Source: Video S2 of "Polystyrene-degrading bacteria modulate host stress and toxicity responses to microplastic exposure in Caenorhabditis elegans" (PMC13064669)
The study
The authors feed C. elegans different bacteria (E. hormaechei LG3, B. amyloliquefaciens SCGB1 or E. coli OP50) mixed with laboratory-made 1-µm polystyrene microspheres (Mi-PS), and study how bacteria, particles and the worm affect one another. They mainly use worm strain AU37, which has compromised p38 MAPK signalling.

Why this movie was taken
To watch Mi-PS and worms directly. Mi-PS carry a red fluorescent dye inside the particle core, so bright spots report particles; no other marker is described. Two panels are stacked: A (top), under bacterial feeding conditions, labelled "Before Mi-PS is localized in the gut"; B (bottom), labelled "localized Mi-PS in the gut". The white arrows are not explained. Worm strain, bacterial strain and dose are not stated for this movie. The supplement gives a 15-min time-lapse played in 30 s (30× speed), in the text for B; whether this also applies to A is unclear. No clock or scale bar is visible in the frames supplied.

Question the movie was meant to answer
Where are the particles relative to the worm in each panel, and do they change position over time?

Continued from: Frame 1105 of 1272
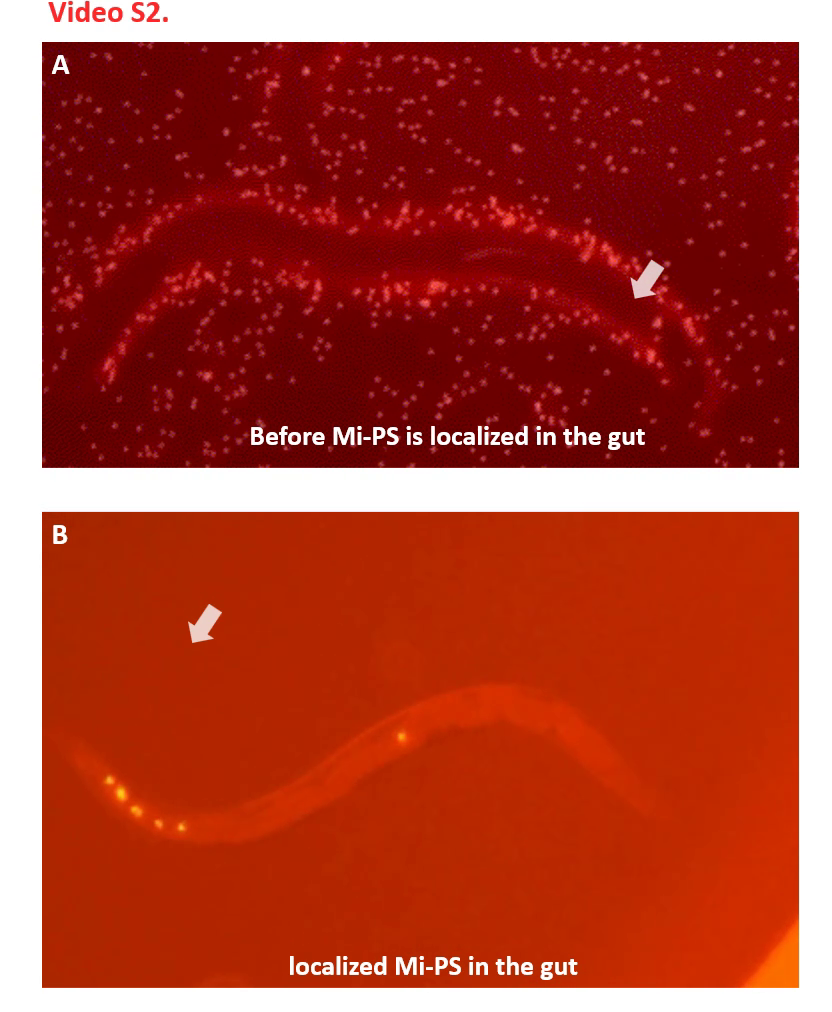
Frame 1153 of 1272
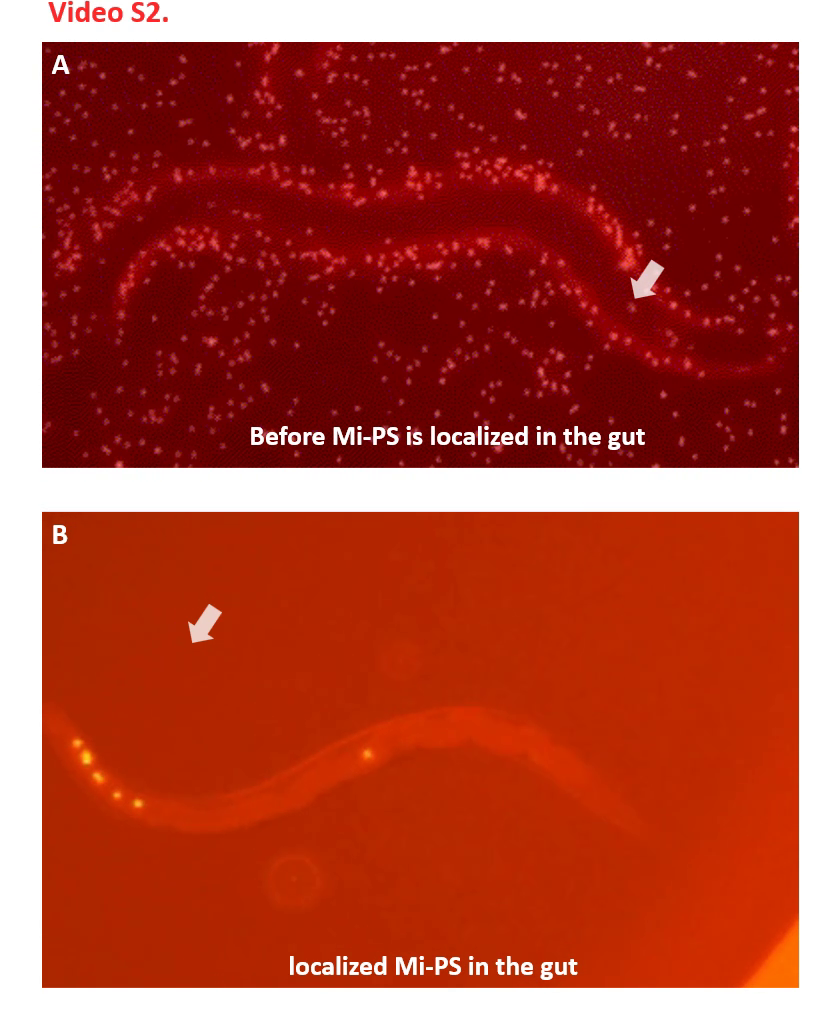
In A, the worm's body-wall muscles uncurl the tapered end, mostly early in the interval, then hold it in an outward reach. The replayed first pulse of Mi-PS meanwhile runs from the mid-trunk into its far part, where it slows and resolves into a file of spots that creep on. The mid-trunk streak fades because this cargo has moved past. Cargo goes quickly through the middle of the body and slowly in the far trunk, as if flow weakens there or contents accumulate. The trunk's shift toward the second worm is mostly drift shared with the free particles, so flank Mi-PS keeping up with it says little about adhesion.

In B, the replayed worm slips slowly, row end leading, with little bending. Its crest moves along with the mid-body spot, so this looks more like displacement of the whole body than a wave driving it. The five Mi-PS spots keep their row length and distance from the mid-body spot. A ring outside drifts in a different direction from the worm, consistent with loose material at another depth, while the worm's own cargo stays with its tissue.

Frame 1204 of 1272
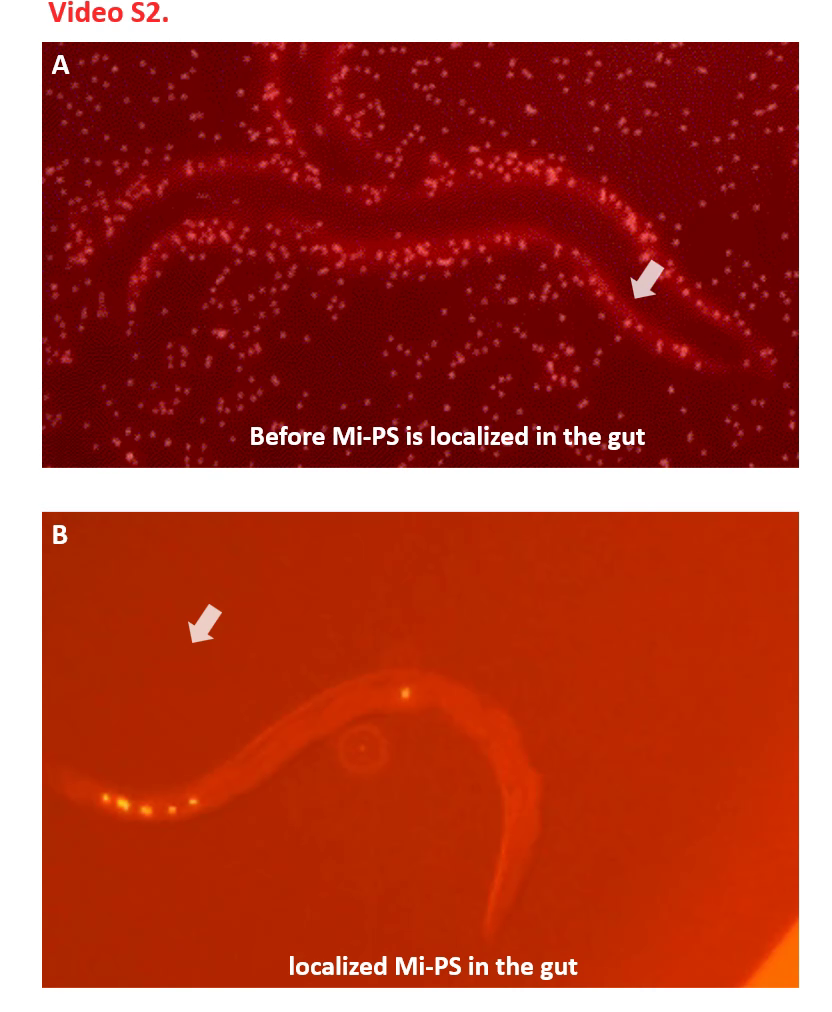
In B, the replayed worm reverses its travel while its Mi-PS stay with their tissue. After a near-still start, body-wall muscles snap the far half into a deep curve, briefly smearing the mid-body spot, then slowly open the far tip's inward hook. The crest now lies over the mid-body spot and the trough over the row. The bends have therefore passed toward the row end relative to the body while the worm slipped far end leading, which would be forward crawling if the far end is the head. Row length, order and distance to the mid-body spot hardly change, as when these frames were first shown, so the evidence for retention is neither stronger nor weaker.

In A, the tapered end eases from its outward recurve into a straighter reach with both flanks still lined. Inside, the second pulse of Mi-PS runs inward and the far batch streaks away round the bend. The second worm advances until it touches the trunk, their particle-free bands join and the lining parts, consistent with merging liquid films, though pushing remains possible and only this one contact was recorded.

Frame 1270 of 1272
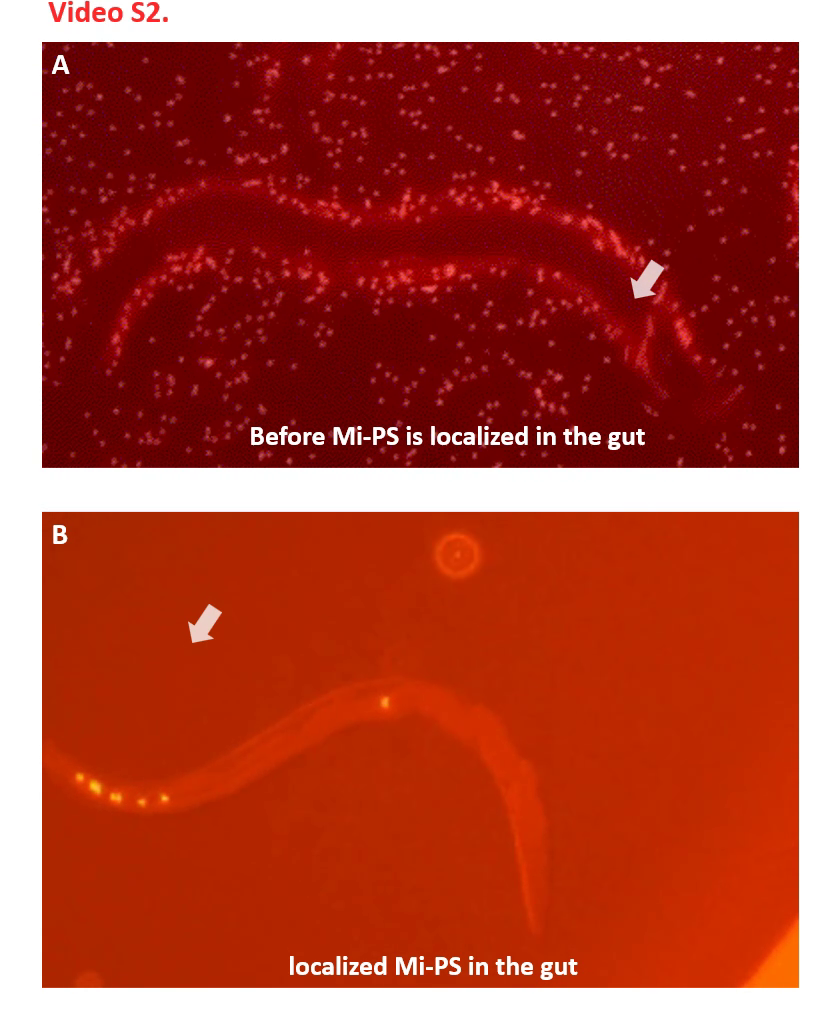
In B, the movie ends within the replay, the worm slipping slowly, row end leading, while body-wall muscles open its far tip outward. The five Mi-PS spots keep their order and row length, and their distance to the mid-body spot is unchanged. The outside ring passes across the worm's outline at steady speed and sharpens on the other side without disturbing the row, so it is probably at another depth. Over the single clip of about 900 frames, the cargo has moved only with its tissue. That supports retention in the gut for as long as the clip lasts, 15 minutes by the authors' statement, but mechanism, permanence and head-tail position stay unresolved.

In A, the clip restarts once more, so the worms are not seen parting. The tapered end curls downward while worm and field drift together, and the spots inside the trunk run inward along the midline on their way to the far trunk. Streaks at the edge of the curl are probably dragged particles. Most particles remain outside, yet some clearly travel inside the body; passage through the mouth and expulsion are not shown.

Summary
*C. elegans* swallows bacterium-sized particles through its pumping pharynx; food then passes along the intestinal lumen, and defecation expels part of it. Both panels are loops. A is one clip of about 152 frames shown eight times or more, with restarts near frames 141, 293, 445 and so on; B is one clip of about 900 frames whose opening is shown again from about frame 904.

In A, Mi-PS move through the worm. Spots resting inside the trunk near the tapered end shoot inward along the midline, cross about five body widths in about 40 frames and slow in the far trunk. A second pulse follows, and the first batch then streaks round the bend into the far end of the body. Free particles outside show no such run. Trunk, flank particles and field meanwhile drift together by about one body width, and a second worm touches the trunk once; worms seeming to part are restarts.

In B, the worm flexes, coils and slips in both directions while its five-spot row keeps its length within about 2% and its place relative to the mid-body spot.

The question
The movie largely answers it. In A, most Mi-PS lie around the worm and along its flanks (frame 1), but some are inside and move from near the tapered end toward the other end (frames 37 to 100), best read as luminal transport; entry at the mouth and expulsion are not seen. In B, the spots lie along the body axis, consistent with gut, and move only with the tissue (frames 1, 445, 748). Depth, anus and head-tail polarity are unresolved, so B's gut location rests partly on the label. The authors state 15 minutes for B, which can apply only to the single clip. Fast bends blur the spots over a fair part of each step, so exposures were long or playback is closer to real time; true duration is uncertain. A's duration is unknown, and the panels do not follow one worm.

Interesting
First, A's cargo moves in pulses, always in one direction. Pumping could drive swallowed fluid backward, or defecation could drive the flow; in other worms the defecation program pushes contents toward the pharynx, then toward the anus (PMC9492717). I am confident of the movement, not of its driver or of which end is the head. Imaging pumping and body contractions together with Mi-PS, with a time stamp, would decide.

Second, B's cargo stays put through strong bending. It may be trapped in lumen contents or held at the gut wall, or defecation may be weak. Stable spacing is clear, its cause is not. Scoring defecation while tracking Mi-PS, then chasing with particle-free food, would test this.

Third, A's particles line both worms' edges, and the lining opens at the one contact. Surface liquid films could collect particles and merge, but shared drift removes most evidence for adhesion. Washing, submerged worms and killed worms could separate films, adhesion and pushing.

